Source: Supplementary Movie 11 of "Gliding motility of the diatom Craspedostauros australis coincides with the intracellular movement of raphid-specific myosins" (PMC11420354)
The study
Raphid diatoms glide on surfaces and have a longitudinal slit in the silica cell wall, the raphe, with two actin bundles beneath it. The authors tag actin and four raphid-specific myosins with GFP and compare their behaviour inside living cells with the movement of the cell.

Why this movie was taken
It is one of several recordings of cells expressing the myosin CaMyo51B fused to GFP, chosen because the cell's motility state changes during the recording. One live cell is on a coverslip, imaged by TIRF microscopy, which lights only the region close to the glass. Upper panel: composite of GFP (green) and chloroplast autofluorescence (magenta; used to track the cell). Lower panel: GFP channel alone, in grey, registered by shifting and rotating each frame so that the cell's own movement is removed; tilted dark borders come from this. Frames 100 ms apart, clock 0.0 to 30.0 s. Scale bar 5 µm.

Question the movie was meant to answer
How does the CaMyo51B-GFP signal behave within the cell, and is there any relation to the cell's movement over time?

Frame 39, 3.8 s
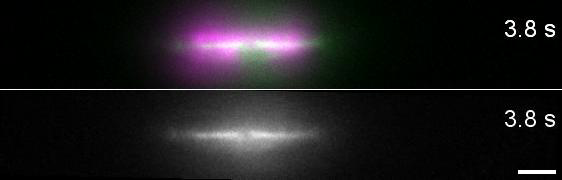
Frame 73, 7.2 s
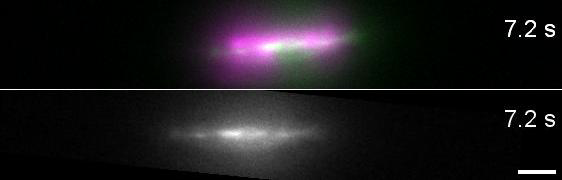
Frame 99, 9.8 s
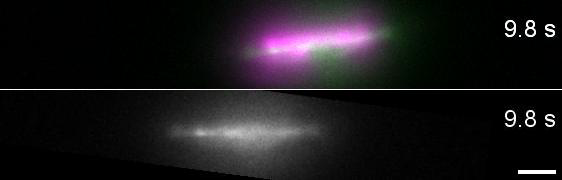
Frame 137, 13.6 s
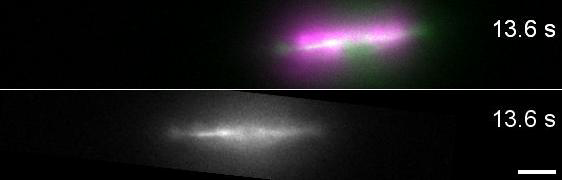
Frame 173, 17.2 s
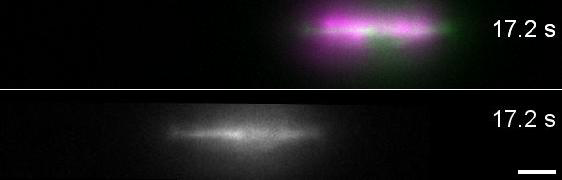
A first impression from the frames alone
A compact spot runs to the trailing pole several times faster than other pools and keeps going while the cell nearly stops. Seen: a narrow streak leaves the pool behind the node at about 8.7 s, is a spot at mid-arm at 9.8 s, and the pole brightens by about 11 s. The notes put it at about 3.4 µm/s, against 0.7–1 µm/s for other drifts, and close to the cell's own peak speed of about 3.5 µm/s. Inference: there may be two transport modes, slow loaded myosin and fast unloaded or detached myosin, with the unloaded speed setting the ceiling for gliding. The start coincides with a swing of the cell axis, and this is one event.

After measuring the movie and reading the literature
Fast myosin streak fits normal rearward flow
A bright patch of labelled myosin really does run to the rear tip of one gliding diatom at about 3 µm/s, even through a half-second stall of the cell, but this is only about 1.3 times the typical speed of other rearward signal in the same cell and below typical speeds in other cells, so it gives no good evidence for a second transport mode.

A raphid diatom is thought to glide because myosins run along actin beneath the raphe and drag adhesive strands backwards. In one CaMyo51B-GFP cell a bright patch leaves the pool behind the node and runs to the trailing pole while the cell stutters. Is it a separate fast mode?

The limits come first. This is one event in one cell. My window-based speed estimate also passes its shuffle threshold in most actin-control windows (22 of 24) and in 7 of 10 windows outside gliding, so I rely on direction and on streaks visible in the kymographs.

The streak itself is seen clearly. It runs from about 8.5 to 11 s at 3.06±0.06 µm/s in the cell frame, and is missing from the equally warped chloroplast channel, which shows only a step when the cell swings at 8.5 s. The cell did stall, for about half a second near 9.4 s, while the spot kept moving; a second later the cell was gliding at 2.4 µm/s, the same as the spot.

The contrast in speed is weaker than claimed. Away from the streak, 17 of 18 gliding windows show rearward movement, at 1.0-5.4 µm/s with a median of 2.4; 7 of 17 reach 3.0 or more. The streak is thus in the faster part of its own movie, by a factor of about 1.3. One speed class fits better than two, with little power. In three other movies of the same myosin, 39 of 42 windows are rearward and 35 of 39 reach 3.0 µm/s. The bright pools barely drift, but a pool's centroid is not a motor speed.

The paper agrees: mean CaMyo51B speed is 5.7±1.0 µm/s, up to 12 for the group against cells up to 4 µm/s, and Fig. 5b plots this streak. A speed of 3 µm/s cannot be the ceiling for gliding. Why the streak starts at the swing, and whether the cell loses grip in the stall, is untested.

A separate point may matter more. In 1 of 3 panels of Fig. 5, the velocity curve of 5b appears about 4.6 s too early: with that shift it matches my tracking at r=0.99, without it r=-0.32 (19 points read by eye). The cell stops at about 21 s, not 17 s, and the montage agrees. Panels 5a and 5c look aligned. The legend and reviewer reply attribute cell-myosin offsets to mechanical compliance; in this panel the time shift would account for much of the offset. How it arose is unknown.

Verdict: real streak, speed within the normal range, already plotted; two modes not supported.

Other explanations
1. Two transport modes with unloaded speed as the ceiling for gliding: about 8%. For: the streak is faster than 12 of 17 other windows in the movie and much faster than pool centroids. Against: speeds are continuous and one class is preferred, at low power; the paper's myosin reaches 12 against cells up to 4 µm/s, so 3 µm/s is no ceiling. Load and in vitro speed were not and cannot be tested here. 
2. Loss of grip during the stall, with regained grip later: about 12%. For: spot 3.8 with cell 0, then 2.4 with cell 2.4, i.e. nearly still relative to the glass. Against: one event, jumpy positions, no adhesion marker. It can coexist with the best explanation. 
3. A moving contact or illumination zone as the cell rocked: about 3%. For: onset at the swing. Against: the swing gives a simultaneous step in both channels and no travelling line in chloroplast. 
4. Registration or display artefact: about 2%. Against: reproduced from the upper panel by my own warp (that fit used GFP itself), small halo drift.

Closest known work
PMC11420354 (source, opened): nearest. Same cell, same streak in the Fig. 5b kymograph, faster mean speeds for the same myosin. Left as new: only the half-second stall during the streak, hidden by smoothing, n=1, and the apparent time shift of one velocity panel. 
PMC13056149 (opened, passages): C. australis switches between one- and two-raphe contact with abrupt reorientation, a possible cause of the swing; no myosin imaging in the passages read. 
PMC3679542 (opened, passages): in Chlamydomonas, motor trains run without cell movement and drive gliding when they pause on the glass; similar logic, different motor. 
PMC13104615 (opened, passages): review, notes steady transport plus elastic elements in diatom gliding. Gutiérrez-Medina's bead study is known to me only as cited in the source.

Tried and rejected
My first version said nearly all other signal moves as fast or faster; the count (7 of 17 at 3.0 or more in this movie) did not bear that out, and it is withdrawn. It also called the actin control and stationary period quiet; with a shuffle null they are not, so the window threshold proves nothing alone. The first slope scan failed on two arms and was corrected. One Gaussian against two: one preferred, n=17. Chloroplast and halo checks were negative. Slow-pool drift of 0.7-1 µm/s was not reproduced. Not testable here: single-molecule speeds, load, in vitro gliding; the searches returned no diatom in vitro motility paper. Movie 12 late cell tracking failed and was not used.

